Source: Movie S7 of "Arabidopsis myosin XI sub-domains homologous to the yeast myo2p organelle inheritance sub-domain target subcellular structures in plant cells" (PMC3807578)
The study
The authors fuse short (42 amino-acid) pieces of the tails of Arabidopsis myosin XI motor proteins, called PAL sub-domains, to YFP. They express them transiently in leaf epidermal cells of Nicotiana benthamiana by Agrobacterium infiltration, and ask which structures they label and whether they affect organelle movement.

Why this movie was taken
It is the comparison for cells that also receive YFP::PAL fusions. Here the Golgi marker is infiltrated by itself, with no myosin fragment. Red is mCherry fused to the first 49 amino acids of soybean α-1,2-mannosidase I, a Golgi marker. Single panel, Leica confocal laser scanning microscope, leaf epidermis, 20 frames about 3 s apart; the printed clock runs from 0 to about 62 s. Scale bar 25 µm.

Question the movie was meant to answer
How do mCherry-labelled Golgi bodies behave over about a minute when no myosin fragment is expressed?

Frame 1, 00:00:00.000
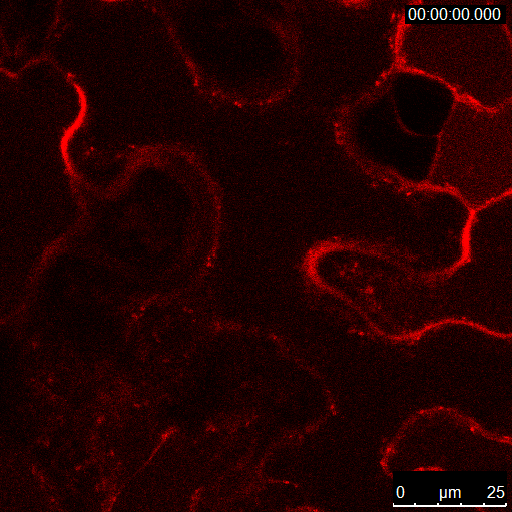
These are jigsaw-shaped leaf pavement cells, each mostly filled by a vacuole that presses the cytoplasm into a thin layer against the wall, with occasional strands crossing the interior. In plants, the Golgi is dispersed as many separate stacks. From other work, these stacks lie close to the ER and travel along actin bundles in a stop-and-go manner, driven largely by myosin XI, whose tail helps specify cargo. The mannosidase I fragment supplies the membrane anchor that retains mCherry in Golgi membranes, so each punctum should be one stack or a small cluster. With no myosin fragment expressed, the recording sets the baseline for native motility.

Here, Golgi bodies dot the cortical cytoplasm along the cell margins, and more are scattered where the section grazes the cortex of the lower-left cell. A straight labelled line there is probably a cytoplasmic strand, a possible transport route. Not all signal is Golgi: continuous bands follow the lobed cell borders, and a faint haze fills some cell interiors. These could reflect marker in the ER, secreted or vacuolar mCherry, or wall autofluorescence. The two darkest compartments, separated by a thin curved boundary, may be small cells lacking marker. One frame cannot reveal which Golgi bodies are moving.

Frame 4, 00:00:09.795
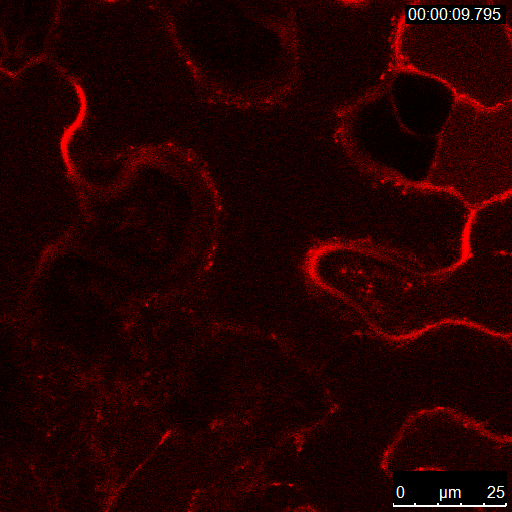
The Golgi bodies are motile, but unevenly so: some linger while others redistribute within seconds. Cell borders and the diffuse interior signal hold still, so this is movement within the cells, not drift of the leaf. In the finger-like lobe beside the brightest border, a small group of Golgi bodies near the tip shifts by only about 0.5–1.5 µm. Another Golgi body appears farther along the lobe within the first 3 s, then stays nearly in place. A tight group on the right flank of the large left-hand lobe also holds, while puncta come and go along the rest of its margin. An elongated signal appears away from the borders at the right, perhaps Golgi bodies in a strand.

This mix fits stop-and-go transport, probably with some stacks engaged by myosin XI on actin and others paused or tethered near the ER. At 3 s sampling a fast stack can outrun identification, and movement through the optical section could also make puncta appear or vanish.

The straight line in the lower-left cell persists, consistent with a stable strand, though no Golgi body can be followed along it. Farther right, on the border of the lobed lower cell, a punctum appears by 3 s and grows into a bright spike pointing off the border, perhaps Golgi-rich cytoplasm gathering at the foot of another strand.

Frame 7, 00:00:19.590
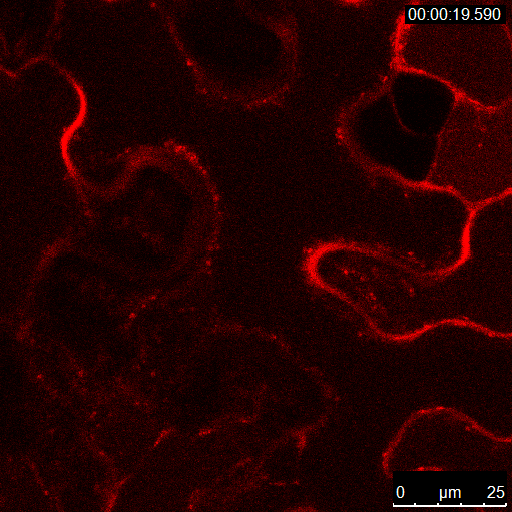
The Golgi population keeps reshuffling while each cell's layout holds, with pausing and moving stacks sharing the same cortex. In the finger-like lobe, one Golgi body near the tip moves less than 1 µm in 10 s, while its neighbour pauses, steps about 1.7 µm away from the tip between 13 and 16 s, then pauses again. That is stop-and-go behaviour in a single stack, if it is the same one. Below the darkest compartments, a cluster thins to about one punctum, while Golgi bodies gather at the crest of the large left-hand lobe and others line up along its lower edge. Such alignment suggests travel along shared actin bundles, though actin is unlabelled and focus shifts could contribute. The elongated signal at the right has gone.

Cytoplasmic strands are remodelling too. From the bright spike on the border of the lobed lower cell, a thin thread reaches about 10 µm into the neighbouring dark interior by 13–16 s, probably a strand growing from, or coming into focus with, its Golgi-rich foot. In the lower-left cell, the straight line persists until about 16 s, then breaks into separate segments, so my "stable strand" was premature: the strand is probably remodelling or leaving focus.

One punctum appears within the haze-filled cell and stays for two frames, as a faint thread emerges from that cell's upper border. If it is a Golgi body, this cell expresses the marker, making mCherry leaked into the vacuole a plausible source of its haze.

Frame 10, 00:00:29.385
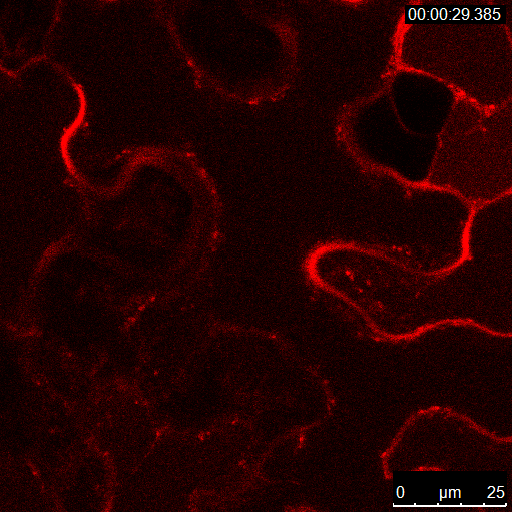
The Golgi bodies that had gathered at the crest of the large left-hand lobe are dispersing: the dense group lasts until about 23 s, then thins to a few, so the gathering was a brief traffic bunching, not a fixed Golgi-rich site. On the same lobe's right flank, one Golgi body creeps toward the crest at about 0.2 µm/s, so slow, steady displacement occurs as well as bursts.

Along the finger-like lobe's upper margin, a pair of Golgi bodies keeps its spacing and moves about 3 µm away from the tip between the last two frames, roughly 1 µm/s if it is the same pair. This is plausible for myosin XI transport; other work in this species gives a mean Golgi speed of 1.1 µm/s (PMC4591342). Moving together could also mean bulk streaming. Inside that lobe, one stack near the tip barely moves, while another farther along shifts about 2 µm away from the tip. A small group on the outer margin beside the dark compartments stays put.

The row along the left-hand lobe's lower edge persists, strengthening the case for a shared track or anchoring region. Golgi bodies also gather on the border between the two haze-filled cells. From there a forked thread extends into the lower of these cells from about 23 s, with a punctum at its fork by 29 s. This looks like a cytoplasmic strand forming or entering focus, and supports marker expression in that cell. In the lobed lower cell, the thread on the bright spike has shortened to its foot.

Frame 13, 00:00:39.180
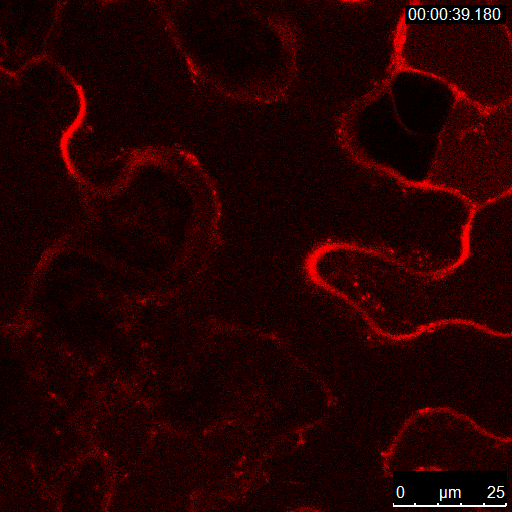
The Golgi bodies switch between holding position and moving, and individual sites fill and empty while the cells stay put. In the finger-like lobe, a stack near the tip stays within about a micrometre until 36 s, then probably steps roughly 2 µm away from the tip, about 0.7 µm/s if it is the same stack. Such a pause followed by a run would fit tether release or myosin XI engagement. Farther along the lobe, about five Golgi bodies line up in an evenly spaced chain parallel to its border by 33 s, as expected if they share a track or an ER tubule, though neither is labelled. On the upper margin, the travelling pair has halted, and from about 36 s other stacks occupy a site farther from the tip. The small group beside the dark compartments barely shifts.

Golgi bodies regather on the shoulder of the large left-hand lobe's crest by 39 s, so this may be a recurrent stopping place or busy track rather than a one-off bunching. The row on its lower edge has thinned, weakening the case for lasting anchorage there.

In the haze-filled cell, the thread persists at 33 s, a bright punctum sits on it at 36 s, and a few puncta lie along it at 39 s. Golgi bodies are therefore probably entering the strand one by one, which strengthens the case that this cell expresses the marker. In the lower-left cell, the remains of the straight line have faded, and an arched thread around a dark area stands out instead.

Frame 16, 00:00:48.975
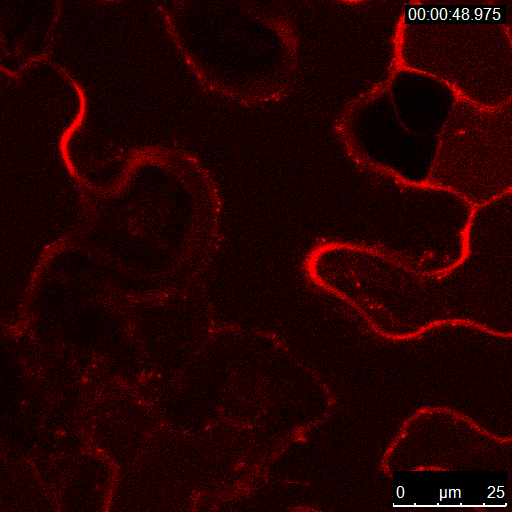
Golgi bodies in the haze-filled cell next to the dark compartments occupy a cytoplasmic strand, where some clear while one dwells. At 42 s about five puncta are strung out along it, and a faint thread runs from them to the cell border. By 46 s all but one have gone. The one left, stretched along a thin line, stays within about 0.5 µm from 42 to 49 s. Haze on both sides of the thread fits a vacuole containing leaked mCherry, crossed by a strand that probably carries actin and ER. A strand is thus not a uniform conveyor: neighbours left within one 3 s interval, or dropped out of focus, while this stack was held.

The crest of the large left-hand lobe had thinned again by 42 s, so it looks more like a transit point than a lasting stop. Golgi bodies in the finger-like lobe and along its upper margin mostly jostle within 2–3 µm, with no clear long run, and the chain inside the lobe shortens.

On the outer margin beside the dark compartments, one punctum stays put while others start to travel toward it. One covers about 2 µm between 46 and 49 s, roughly 0.7 µm/s, with a second just ahead. Local dwelling and rapid clearance thus coexist without any myosin fragment.

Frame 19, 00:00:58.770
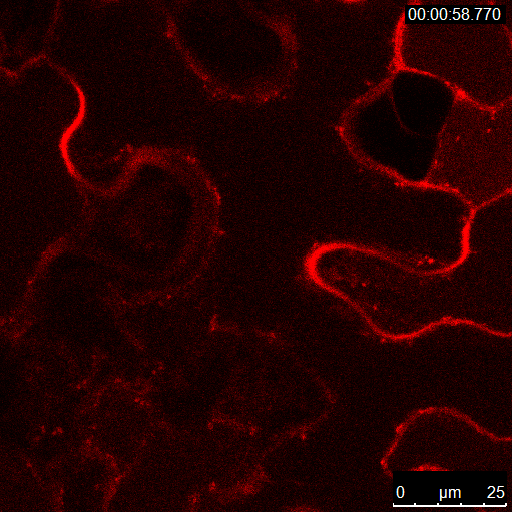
Golgi bodies make their clearest directed run so far, along the outer margin beside the dark compartments. The two stacks that had begun to travel there continue together in the same direction. The rear one covers about 3 µm per 3 s interval until 55 s, by when it has reached the punctum that stays there throughout. From 46 to 55 s it travels some 9 µm at about 0.9 µm/s, a rate plausible for actin–myosin transport, although streaming could carry both. Running and parked stacks thus share one margin.

The haze-filled cell shows traffic resuming after an apparent clearance. The short streak there fades by 52 s and is gone by 55 s, yet at 59 s two separate puncta lie within the haze, with another along the border facing the dark compartments. Stacks are probably still passing through this cell, although movement into focus would look the same.

On the upper margin of the finger-like lobe, a loose cluster resolves into two or three distinct puncta but stays within 2–3 µm, probably held near a shared ER or actin site. Inside the lobe, one stack barely moves until 55 s, then may step nearly 2 µm away from the tip, about 0.6 µm/s if it is the same one.

In the lower-left cell, a tight group disperses while signal and puncta follow curved threads more clearly, consistent with cortical cytoplasm remodelling around the vacuole. The bright foot on the border of the lobed lower cell persists to 55 s, then shrinks.

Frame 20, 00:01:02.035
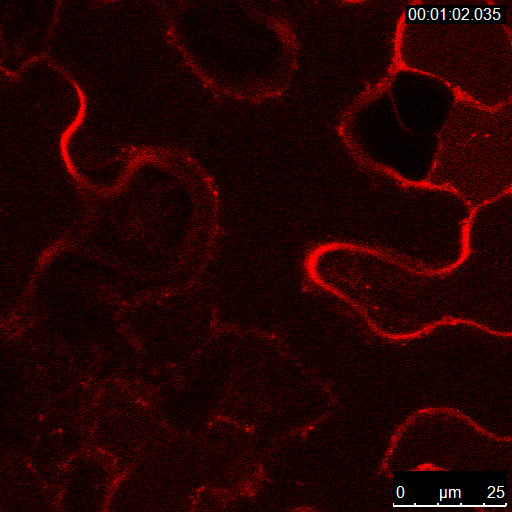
Golgi bodies remain motile to the end of the recording, and a group that looked anchored has now cleared within one 3 s interval. The distinct puncta on the upper margin of the finger-like lobe are gone together, so any tether I proposed there was temporary. Because they vanished as a group, the cytoplasm carrying them may have streamed away or shifted out of focus. Inside that lobe, one stack stays put and its neighbour moves less than 1 µm, so the clearance was local. The bright foot on the border of the lobed lower cell has also nearly gone, so even a site that stayed Golgi-rich for about 50 s empties.

In the haze-filled cell, two Golgi bodies now lie closer together beside a faint streak. If they are the same pair, one travelled about 3.5 µm, roughly 1 µm/s, a plausible myosin XI-driven run, while the other moved about 1 µm. A faint thread has also appeared in the lower cells, consistent with continued cytoplasmic remodelling.

Without a myosin fragment, the baseline is therefore mixed: long pauses, local jostling, slow creep at 0.1–0.2 µm/s, and occasional runs of 0.5–1 µm/s. The creep has a direction. In the finger-like lobe, the stacks that can be followed all shift away from the tip, by 3–6 µm in total, while the borders stay fixed. That suggests slow flow of the cortical cytoplasm or ER beneath them, rather than each stack moving independently.

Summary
These leaf pavement cells keep many separate Golgi stacks in a thin layer of cytoplasm around a large vacuole. From other work, stack movement depends on actin and myosin XI, while tethers to the ER link stacks to a moving network (PMC5853478); whether myosin pulls stacks directly or through streaming was left open (PMC4591342). Neither actin, ER nor motor is labelled here. Golgi bodies redistributed throughout the 62 s while the cell borders held still, so the leaf did not drift. On the large left-hand lobe, the crest filled by about 20 s, thinned, refilled on its shoulder by 39 s and thinned again by 42 s. In the finger-like lobe, stacks lingered, took occasional 2 µm steps and crept away from the tip. On its upper margin, a pair moved about 3 µm at 26–29 s, and a second group sat from about 36 s, then cleared between 59 and 62 s. Beside the dark compartments, two stacks ran together along the margin at 46–55 s. In a haze-filled cell, a forked strand appeared at about 23 s and carried Golgi bodies by 36–49 s. The straight line in the lower-left cell broke up after about 16 s, and an arched thread followed. On the border of the lobed lower cell, a bright foot lasted about 50 s and put out a thread for part of that time.

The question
Largely answered for this field. Without a myosin fragment, Golgi bodies are motile but uneven: some pause for tens of seconds, some creep at 0.1–0.2 µm/s, and some run at 0.5–1 µm/s. The best run covers about 9 µm in 10 s along the margin beside the dark compartments (46–55 s). The finger-like lobe from 0 to 62 s shows lingering and creep, the crest at 0, 20, 39 and 49 s shows redistribution, and the haze-filled cell at 39, 42, 49 and 62 s shows turnover. The runs are close to the mean of 1.1 µm/s reported for control Golgi in this species (PMC4591342). The speeds are tentative because identity is uncertain at 3 s sampling, faster runs would be missed, and one optical section confuses travel with focus change. One field cannot give population averages, and the movie alone cannot show whether a PAL fragment changes motility or prove myosin dependence.

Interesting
Two right-hand cells hold uniform haze, most other cells are much dimmer, and the paired small compartments beside them are darkest of all. The haze may be mCherry that reached the vacuole in proportion to expression, since mCherry has a low pKa, below 4.5 (PMC6508812), and persists in protease-rich lysosomes of animal cells (PMC3931630). The dark pair may be untransformed cells, perhaps of the stomatal lineage. Moderate confidence for the vacuole, low for the lineage. A vacuolar dye, a tonoplast marker and brightfield would test this.

Strands form and vanish within tens of seconds: the straight line is lost, the forked thread appears in the hazy cell, and a thread reaches about 10 µm from the bright foot by 13–16 s and is gone by about 30 s. The vacuole and its strands may be reshaping. Moderate confidence, as focus could contribute. Image tonoplast and actin markers in fast z-stacks, with and without latrunculin B.

Neighbouring Golgi bodies often move or vanish together: the creeping stacks in the finger-like lobe, the pair on its upper margin, the pair beside the dark compartments, and the group lost at 62 s. They may share a track or ER domain, or ride bulk streaming. Moderate confidence in the shared movement, low in its cause. Fast three-dimensional tracking with ER and actin markers would separate these.

